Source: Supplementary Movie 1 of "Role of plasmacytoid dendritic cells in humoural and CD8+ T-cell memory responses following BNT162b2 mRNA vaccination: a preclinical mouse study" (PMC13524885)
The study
The authors inject mice with the Pfizer-BioNTech mRNA vaccine BNT162b2 and study early events in the draining lymph node, including vaccine distribution, uptake by cells and immune responses.

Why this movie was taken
To follow the vaccine in a living, anaesthetised mouse. The popliteal lymph node is surgically exposed and imaged by two-photon microscopy (10x objective, one image every 30 s; full recordings last 90 min) around injection of 2 µg DiD-labelled vaccine into the footpad. White: vaccine. Green: CX3CR1 (dendritic cells and medullary macrophages; apparently a CX3CR1-GFP reporter mouse). Yellow: CD169 antibody (subcapsular sinus macrophages). Blue: CD21/35 antibody (B cell follicles). White outlines drawn by the authors mark the subcapsular sinus, follicles (F), interfollicular region (IF) and medulla. Single panel, opening with a title card. The printed clock is probably min:s; whether its zero is the moment of injection is not stated. Scale bar 200 µm.

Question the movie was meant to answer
Does vaccine signal in the node change over the recording, and if so when and in which regions?

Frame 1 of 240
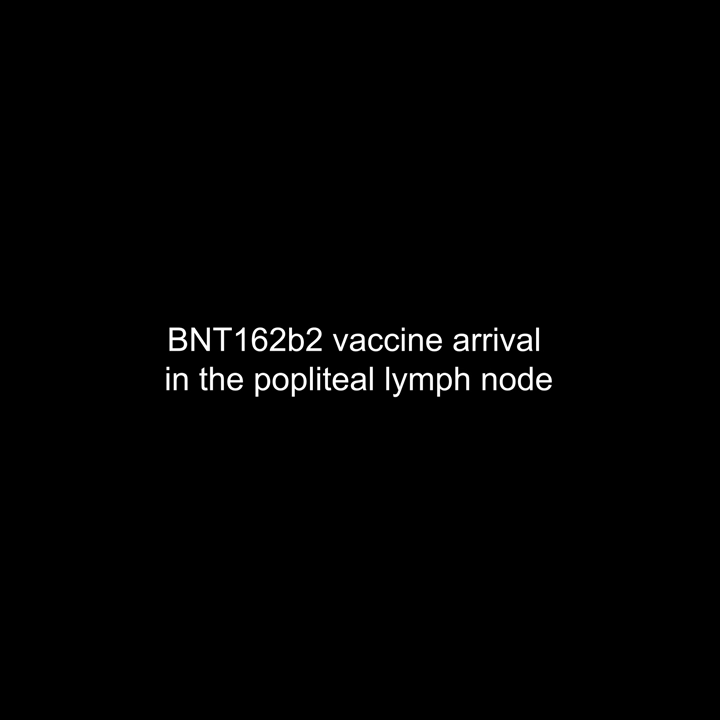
The popliteal lymph node filters lymph draining from the mouse's footpad, and this experiment asks when and where an mRNA vaccine injected there reaches it. From other work, lymph enters through afferent vessels into the subcapsular sinus, where CD169+ macrophages sit across the sinus floor and catch particles. Most lymph then flows around the node to the medulla, whose macrophages clear much of what remains. Beneath the sinus lie B cell follicles, marked here by CD21/35 on B cells and follicular dendritic cells, with interfollicular regions between them where dendritic cells can sample incoming material. CX3CR1 reports dendritic cells and medullary macrophages.

BNT162b2 is mRNA packed in lipid nanoparticles, roughly 100 nm across. Particles of that size can travel in lymph without a carrier, probably within minutes, whereas delivery by migrating skin dendritic cells usually takes many hours; a 90 min recording therefore mainly tests the first route. DiD is a lipophilic dye, so its signal reports the particle's lipid, not intact mRNA or spike protein translation, and could persist or transfer after a particle breaks up.

Only the title card is showing, announcing vaccine arrival, so the node's state before or after vaccine entry cannot yet be judged.

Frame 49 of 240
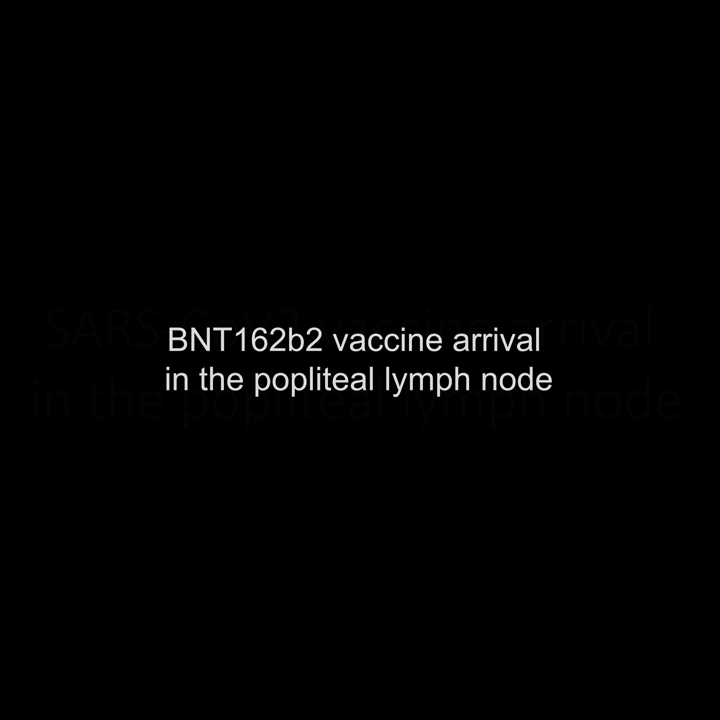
The lymph node is still out of view: the title card is only beginning to fade, so no tissue, vaccine signal or clock has appeared, and this interval says nothing about whether the vaccine has reached the node. Because no experimental time can be read from the card, these frames should not be counted as a vaccine-free baseline.

A true baseline will have to come from the first tissue images. If DiD signal is low there and then rises first in the subcapsular sinus or medulla, that would favour particles carried freely in lymph. Signal already present in the first image would instead mean either that vaccine arrived before the recording began or that tissue autofluorescence contributes to that channel, and only its change over time could separate the two.

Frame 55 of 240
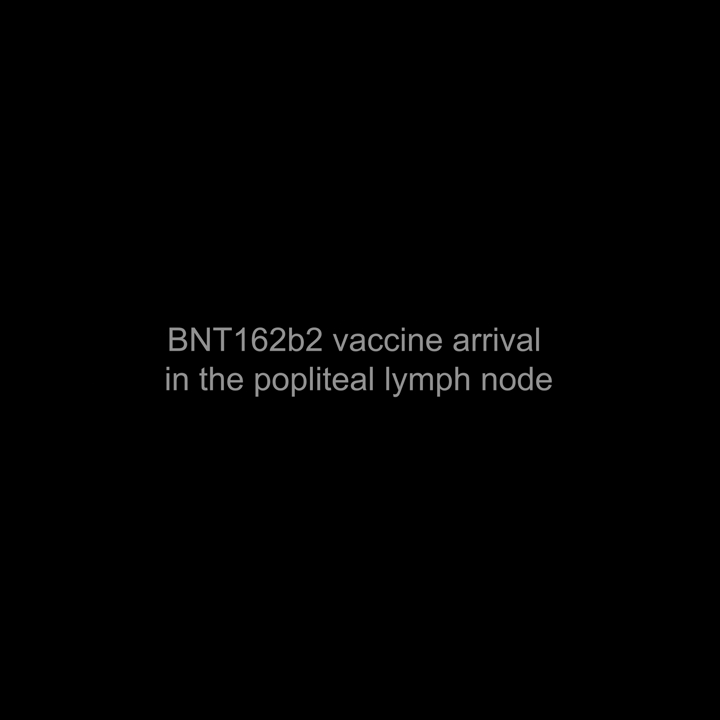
The lymph node has still not come into view: the title card is only fading further, with no tissue, vaccine signal or clock, so this interval adds no evidence about vaccine entry and no experimental time can be assigned to it.

When tissue appears, the CD169, CD21/35 and CX3CR1 signals should be read first, because they show which compartments lie within the imaged depth. That matters for interpreting the vaccine channel: two-photon light reaches only the outer few hundred micrometres of a node, so a region without DiD signal may be free of vaccine or may simply lie too deep. DiD overlapping CD169+ or CX3CR1+ cells would be compatible with uptake, but at 10x it could equally be particles in the sinus lumen beside those cells; signal that stays with the same cells while lymph keeps flowing would favour capture.

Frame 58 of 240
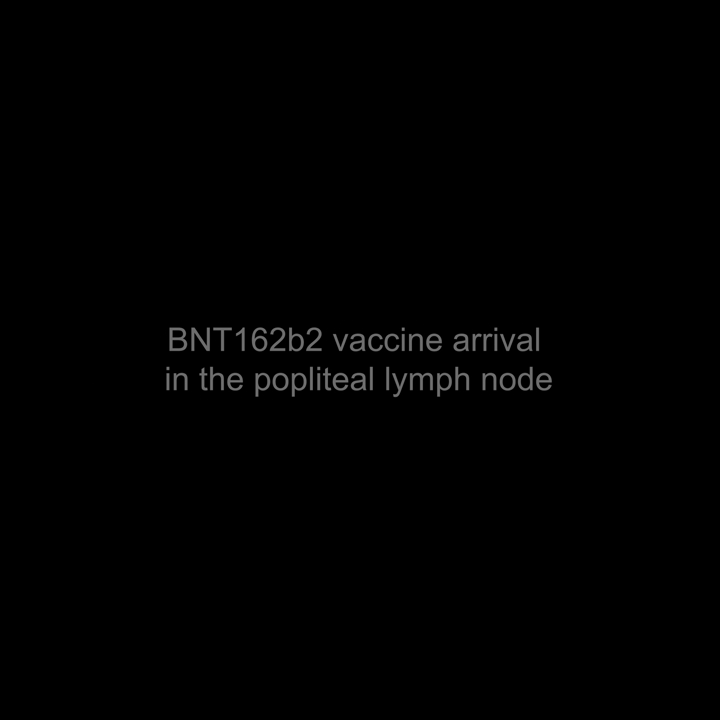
The lymph node remains out of view: only the fading title card is present, even when this dim frame is brightened, so no marked cells, DiD signal or clock can be read. The interval therefore neither supports nor weakens lymph-borne arrival of the vaccine, and the node's starting state is still unknown.

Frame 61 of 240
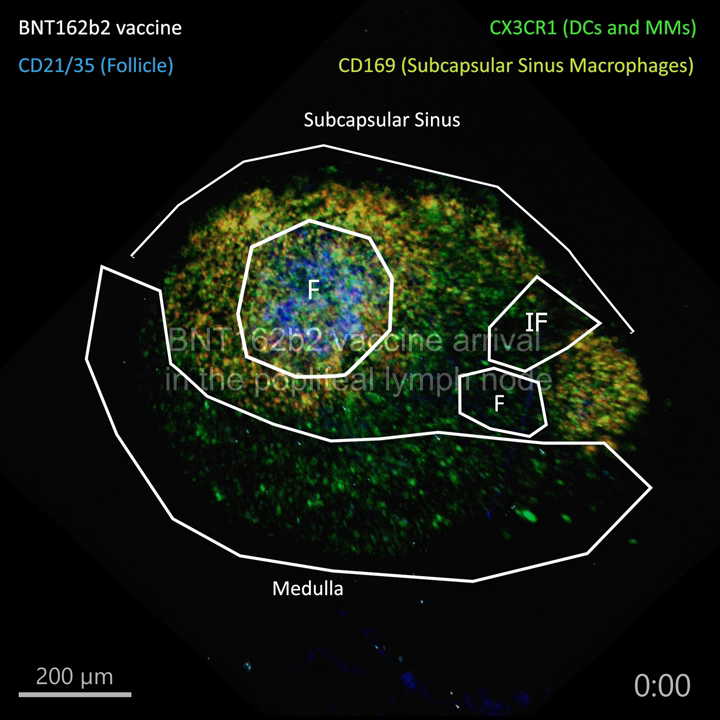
The node comes into view at 0:00 with little or no recognisable vaccine signal, so DiD-labelled particles have not accumulated detectably in the imaged tissue. The few pale specks, some outside the node, could be debris or autofluorescence, and the fading title hides weak signal across the centre. This is a usable low-signal baseline, though the clock does not say whether injection has happened.

The filtering compartments are already distinct. CD169+ macrophages form a dense band under the subcapsular sinus and around the large follicle, with another patch at the far end of the node. CD21/35 marks that follicle's core, where CD169 and CX3CR1 signals overlap it, probably because sinus-floor cells lie above it in a projected view. CX3CR1+ cells extend through the cortex and dominate the medulla. The smaller outlined follicle has little CD21/35, perhaps because it lies deeper or received less antibody, so absent vaccine signal there would be harder to interpret.

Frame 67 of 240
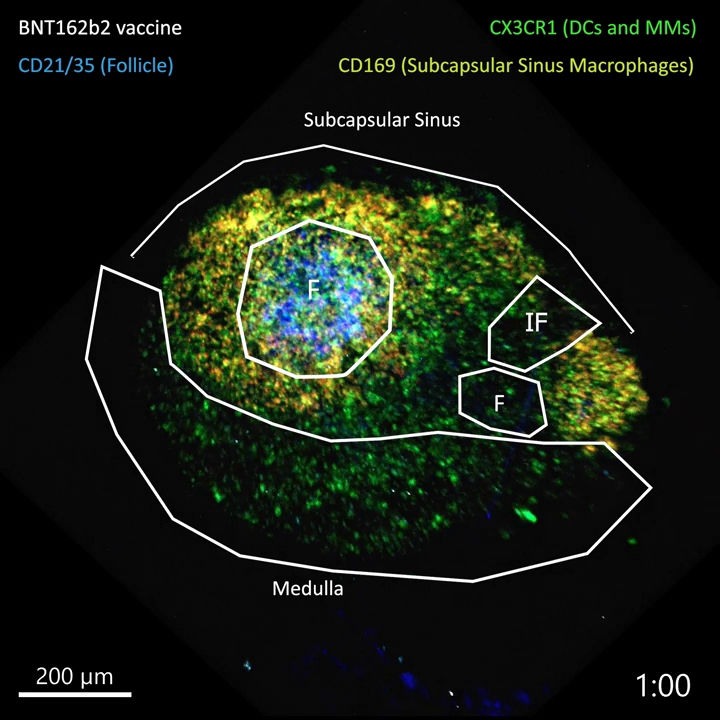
The node still holds no accumulated vaccine at 1:00: with the title now gone, no DiD signal builds up in the sinus, follicles, interfollicular region or medulla, which firms up the low-signal baseline. CD169, CD21/35 and CX3CR1 all look brighter together, but this follows the movie's fade-in and should not be read as macrophage or dendritic cell activation. Their patterns hold still, as expected of largely resident cells over one minute.

The few pale specks in and near the medulla do not stay with the same cells from one time point to the next, so they are not evidence of capture. They could be isolated particles or debris carried in fluid, or detector noise; images 30 s apart cannot tell these apart. At least two specks outside the node stay put, more consistent with fixed debris or autofluorescence. A sustained rise along the sinus or in the medulla would be needed to call arrival.

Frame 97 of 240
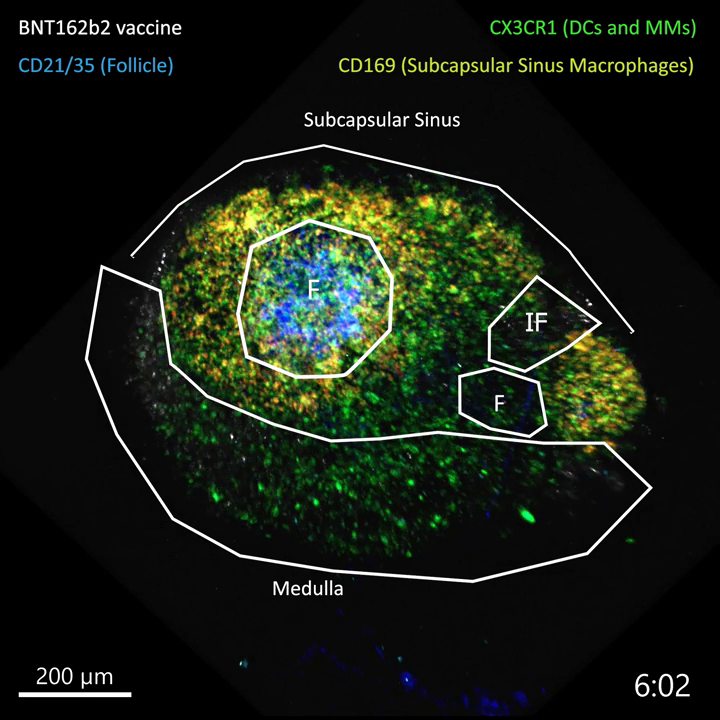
Vaccine is now entering the node along its margin: the sustained DiD rise missing from the baseline has begun. Scattered puncta appear near 3:31 where the subcapsular sinus meets the medulla. They are sparser at 4:01, then by 5:01–6:02 they line that sinus edge and a faint haze builds in the adjoining medulla. Weaker signal also appears at the far end of the node from about 4:01–4:31, at the medullary tip and as faint streaks in the interfollicular region beside the sinus. That region has gained about as much by 6:02 as much of the medulla near the junction, so it receives vaccine from early on.

Loose puncta appearing first along the lymph-filled margins favour particles carried freely in lymph over transport by migrating dendritic cells. The haze is probably many unresolved particles, and the bright puncta clusters or loaded cells. The puncta shift between images, so they look like passing material and capture is not yet shown. Neither follicle gains clear DiD, although dense CD169 signal could hide weak vaccine around the large one. CD169 and CX3CR1 patterns stay put. With injection time unknown, 3:31 is not a transit time.

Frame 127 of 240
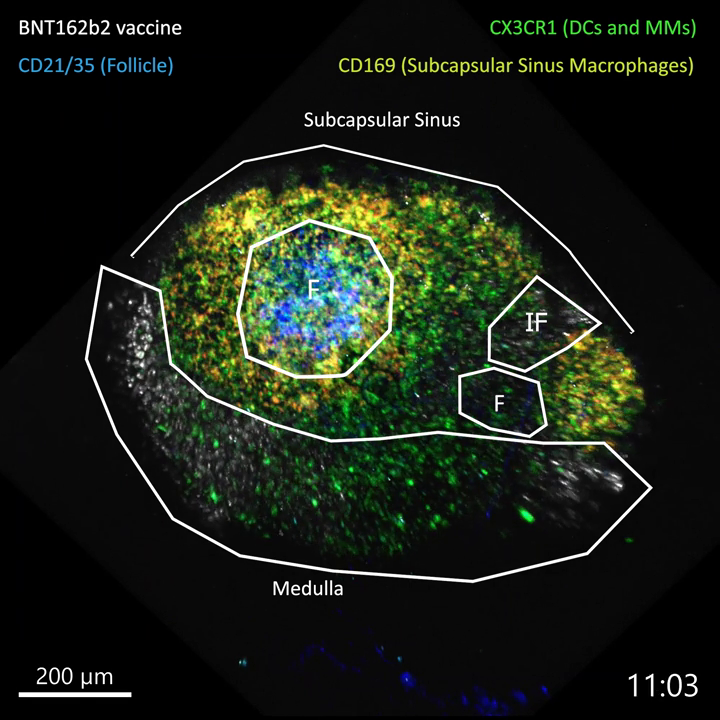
The medulla is now taking up most of the visible vaccine, as expected if lymph carries particles around the node and into the medullary sinuses. DiD builds steadily from 6:02 to 11:03, first next to the sinus–medulla junction, then along the medulla toward its middle, and separately at the opposite medullary tip, while the central medulla gains almost nothing. This two-ended filling could mean more than one lymph path, or one curved filtering belt seen at its two ends.

Near the junction, haze resolves by about 8:32 into cell-sized rounded bodies, some with dark centres, that brighten largely in place. That favours binding or uptake by resident cells, probably medullary macrophages. One CX3CR1+ cell there becomes loaded while a close neighbour stays clear, and overall the loaded bodies match the earlier CX3CR1 pattern no better than chance, so most are not clearly CX3CR1+ cells.

The bright sinus-edge puncta of 6:02 and a beaded string in the medulla at 8:32 are gone soon after, fitting moving material, but a faint haze now persists and grows along the sinus. The interfollicular streaks also brighten, and weak signal starts inside and beside the smaller follicle. The large follicle does not clearly fill.

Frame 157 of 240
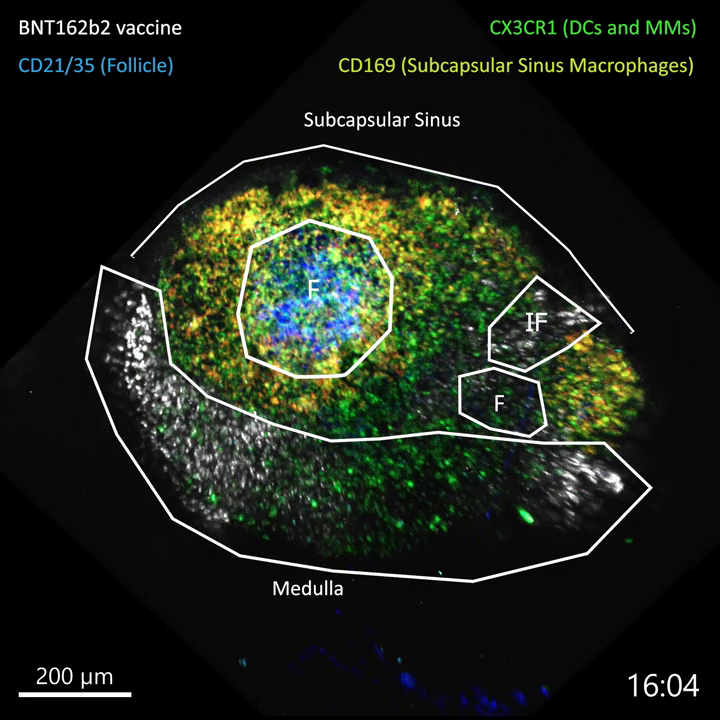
The medulla keeps retaining vaccine faster than lymph clears it, and near the sinus–medulla junction it loads between 11:03 and 16:04 at the fastest rate so far. The same rounded bodies there brighten in place and their dark centres become harder to see. This strengthens the case for capture by resident cells, probably macrophages internalising particles, although surface binding would look similar and the brightest cells may simply be near saturation. Most are still not clearly CX3CR1+.

Labelling also strengthens and extends toward the central medulla, but the centre remains dominated by CX3CR1+ cells with little vaccine. Upstream cells may be depleting the lymph, or this part may be fed later. A beaded string near the medullary border at 13:33 is gone by 14:04, so particles are probably still passing through.

The interfollicular region now holds clearly more DiD, and a chain of small stationary deposits runs from it across the smaller follicle's outline into the cortex on that follicle's inner side. Vaccine is therefore being held in cortex as well as medulla. Puncta along the CD169+ sinus come and go over a faint haze that stops rising by about 13 min, which suggests that the sinus mainly carries vaccine while the medulla accumulates it; dense CD169 could still mask weak uptake. The large follicle shows no clear gain.

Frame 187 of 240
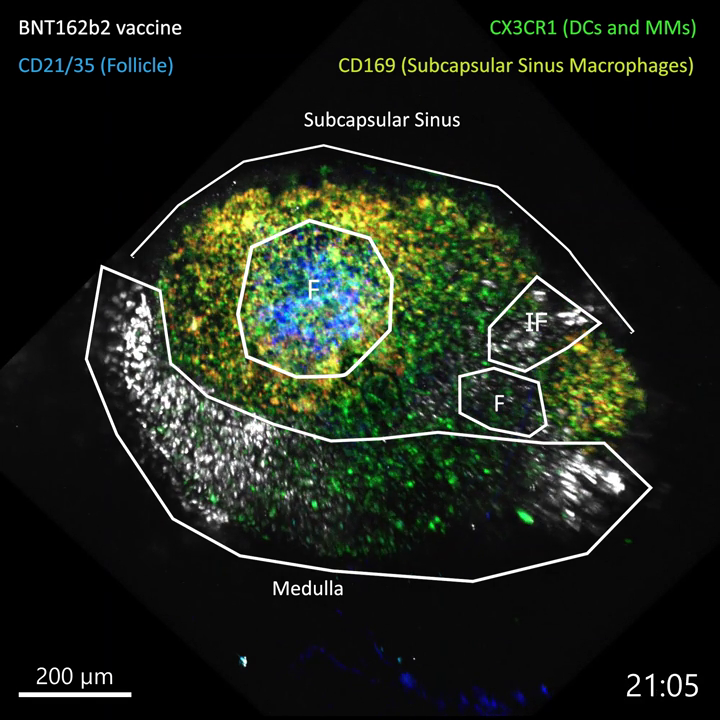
The medulla is still accumulating vaccine between 16:04 and 21:05, but mainly by loading territory it already occupied. Near the sinus–medulla junction DiD rises more slowly than before, while the opposite tip keeps almost the same pace. In the stretch leading toward the central medulla, more of the haze now resolves into discrete, stationary, cell-sized bodies, with a bright cluster along the cortical border. This supports progressive capture by fixed cells, with the medulla acting as a filter, though uptake and surface binding still look alike. The central medulla stays rich in CX3CR1+ cells and poor in vaccine, so the earlier lag now looks more like a lasting difference in lymph supply, upstream depletion or cell type.

The interfollicular streaks also brighten in place, suggesting retention there. They do not follow the CX3CR1 pattern, so CX3CR1+ dendritic cells are not the obvious holders; in other work, sinus macrophages in interfollicular pockets capture some lymph-borne antigens (PMC4574315). The deposits inside and beside the smaller follicle keep strengthening, though they may lie above or below it. The CD169+ sinus shows transient puncta over a steady faint haze, and the large follicle shows no clear gain.

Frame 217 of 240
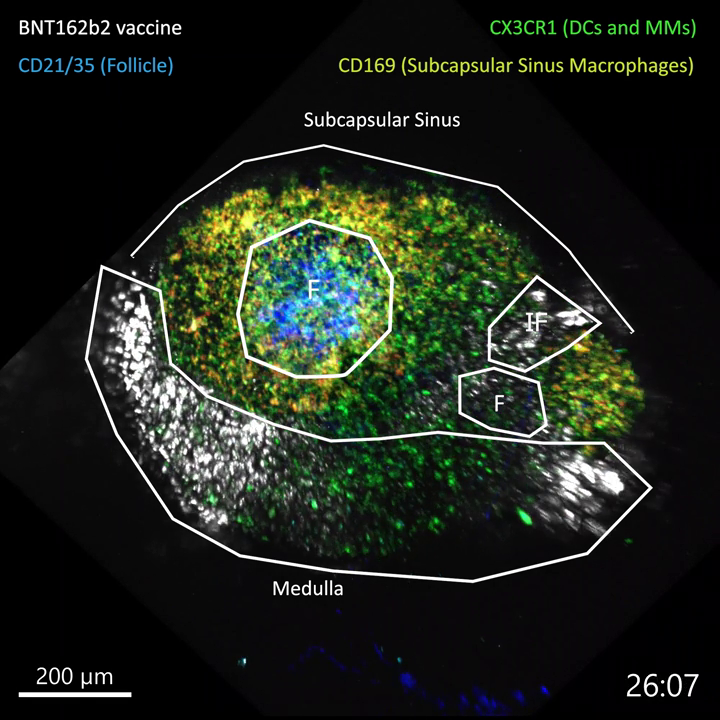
The medulla continues to load captured vaccine between 21:05 and 26:07, with little spread into new territory. The same cell-sized bodies near the sinus–medulla junction brighten gradually in place, and dimmer ones at its uppermost edge become clearer. The opposite medullary tip gains about as much in absolute signal, and proportionally more, so the later-filled end is catching up. Supply and retention therefore still outpace loss. Loading near the junction is slowing, though the brightest cells are near saturation and this may exaggerate the slowing. Dispersal of the label by cell migration is not evident.

The boundary with the vaccine-poor central medulla barely moves, which argues against a simple delay in filling and for a lasting regional difference in supply or capture. The interfollicular streaks and the deposits in and beside the smaller follicle gain only modestly now. The streaks' shared slant may be optical distortion at the node's curved edge, so it should not be read as dendritic cell shape or flow direction.

The CD169+ sinus still shows shifting puncta, somewhat fewer than at their height, over a steady haze, and the large follicle shows no clear gain.

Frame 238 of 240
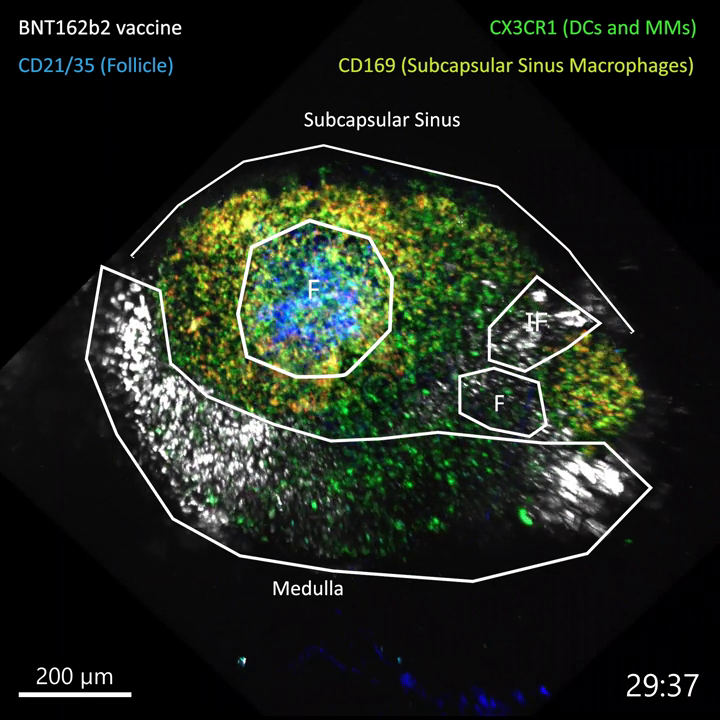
The medulla is still filling, but more slowly: between 26:07 and 29:37 both ends keep gaining vaccine, at roughly 55–65% of the rate of the previous five minutes, and none is visibly lost. Areas that are not saturated slow in much the same way, so saturation alone does not explain it; falling supply or cells reaching capacity could. Elsewhere the node has moved to holding: deposits in and beside the smaller follicle, and at the edge of the central medulla, no longer increase, while the interfollicular region gains slightly. Puncta still appear briefly along the CD169+ sinus, so some delivery probably continues.

A DiD streak appears against the flank of one bright CX3CR1+ cell beside the opposite medullary tip at about 27:30, and in the last image that cell is bent around it. This could be contact with vaccine or a loaded neighbour; uptake is not shown.

Overall, vaccine signal rose from about 3:31, first at the sinus–medulla margin, then mainly in the medullary ends and, more weakly, the interfollicular region and the cortex around the smaller follicle. The central medulla stayed poor in vaccine, and the large follicle showed no clear gain. This supports lymph-borne delivery and regional retention, but does not prove internalisation or mRNA translation.

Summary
The popliteal node filters lymph from the footpad: fluid enters the subcapsular sinus and passes largely to the medulla, where, in other work, macrophages remove particles. From 0:00 until about 3:00 the node held little recognisable vaccine. DiD puncta appeared from about 3:31 near the sinus–medulla junction, and by 6:02 they lined that edge, with haze in the adjoining medulla and weaker signal at the opposite medullary tip and in the interfollicular region.

By 11:03 both medullary ends were filling and stationary, cell-sized bodies were brightening in place, suggesting capture by resident cells, probably macrophages. Near the junction, loading was fastest between 11:03 and 16:04. It then slowed but continued at both ends to 29:37. Deposits in and around the smaller follicle stopped increasing after about 26 min. The central medulla stayed vaccine-poor. The CD169+ sinus showed transient puncta over a faint haze that stopped rising by about 13 min, as if it mainly carried vaccine that the medulla then accumulated.

Moving puncta at the lymph-filled margins before any tissue loading favour freely drained particles over migrating dendritic cells. DiD reports lipid, so neither intact mRNA nor translation is shown.

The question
Yes, vaccine signal changes, and the movie answers when and where clearly for the imaged tissue, but only partly for the whole node, and for 30 min of the 90 min experiment. Frames 61–79 (0:00–3:01) give the low-signal baseline. Signal first rises at the sinus–medulla margin from about 3:31 (frame 82), and at the opposite tip from about 4:01–4:31. Frames 127–157 (11:03–16:04) show strong medullary filling, with gains in the interfollicular region and in and beside the smaller follicle. Frames 217–238 show slower but continuing medullary filling to 29:37. The large follicle shows no clear gain; deposits within the smaller follicle's outline are clear, but may lie above or below it. Unknown injection time prevents a transit estimate, depth and dense CD169 signal could hide vaccine, saturation hides some late gain, and one node gives no measure of variation.

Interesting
First, the central medulla remains rich in CX3CR1+ cells but poor in vaccine between two loaded ends. In other work, dextran tracer collected in mouse popliteal nodes as a belt at the border between subcapsular and medullary sinuses, built of reticular lymphatic endothelium and CD169+F4/80+ medullary macrophages, while the deeper medulla took up little (PMC9251010). The two loaded ends may be that belt seen from one side. I am confident of the pattern and moderately of this explanation; separate lymph inputs are an alternative. MARCO and LYVE-1 staining with an inert lymph tracer would test it.

Second, loaded bodies match the CX3CR1 pattern recorded before vaccine arrived no better than chance, so masking by vaccine signal does not explain their low CX3CR1. One CX3CR1+ cell at the junction loads while its neighbour does not. They could be CX3CR1-low macrophages, lymphatic endothelial cells or other cells. Confidence is moderate at this magnification. F4/80, CD169 and LYVE-1 staining, or flow cytometry, would identify them.

Third, the sinus haze levels off while the medulla keeps gaining, and fixed deposits form in the interfollicular region and along the smaller follicle. Sinus macrophages may let most particles pass, while cells deeper in hold them; sinus macrophages in interfollicular pockets capture some antigens in other work (PMC4574315). Confidence is low to moderate: CD169 signal may hide vaccine, the haze may include out-of-focus light, and antibody binding might alter capture. Unlabelled controls, macrophage depletion and sectioned nodes would test this.

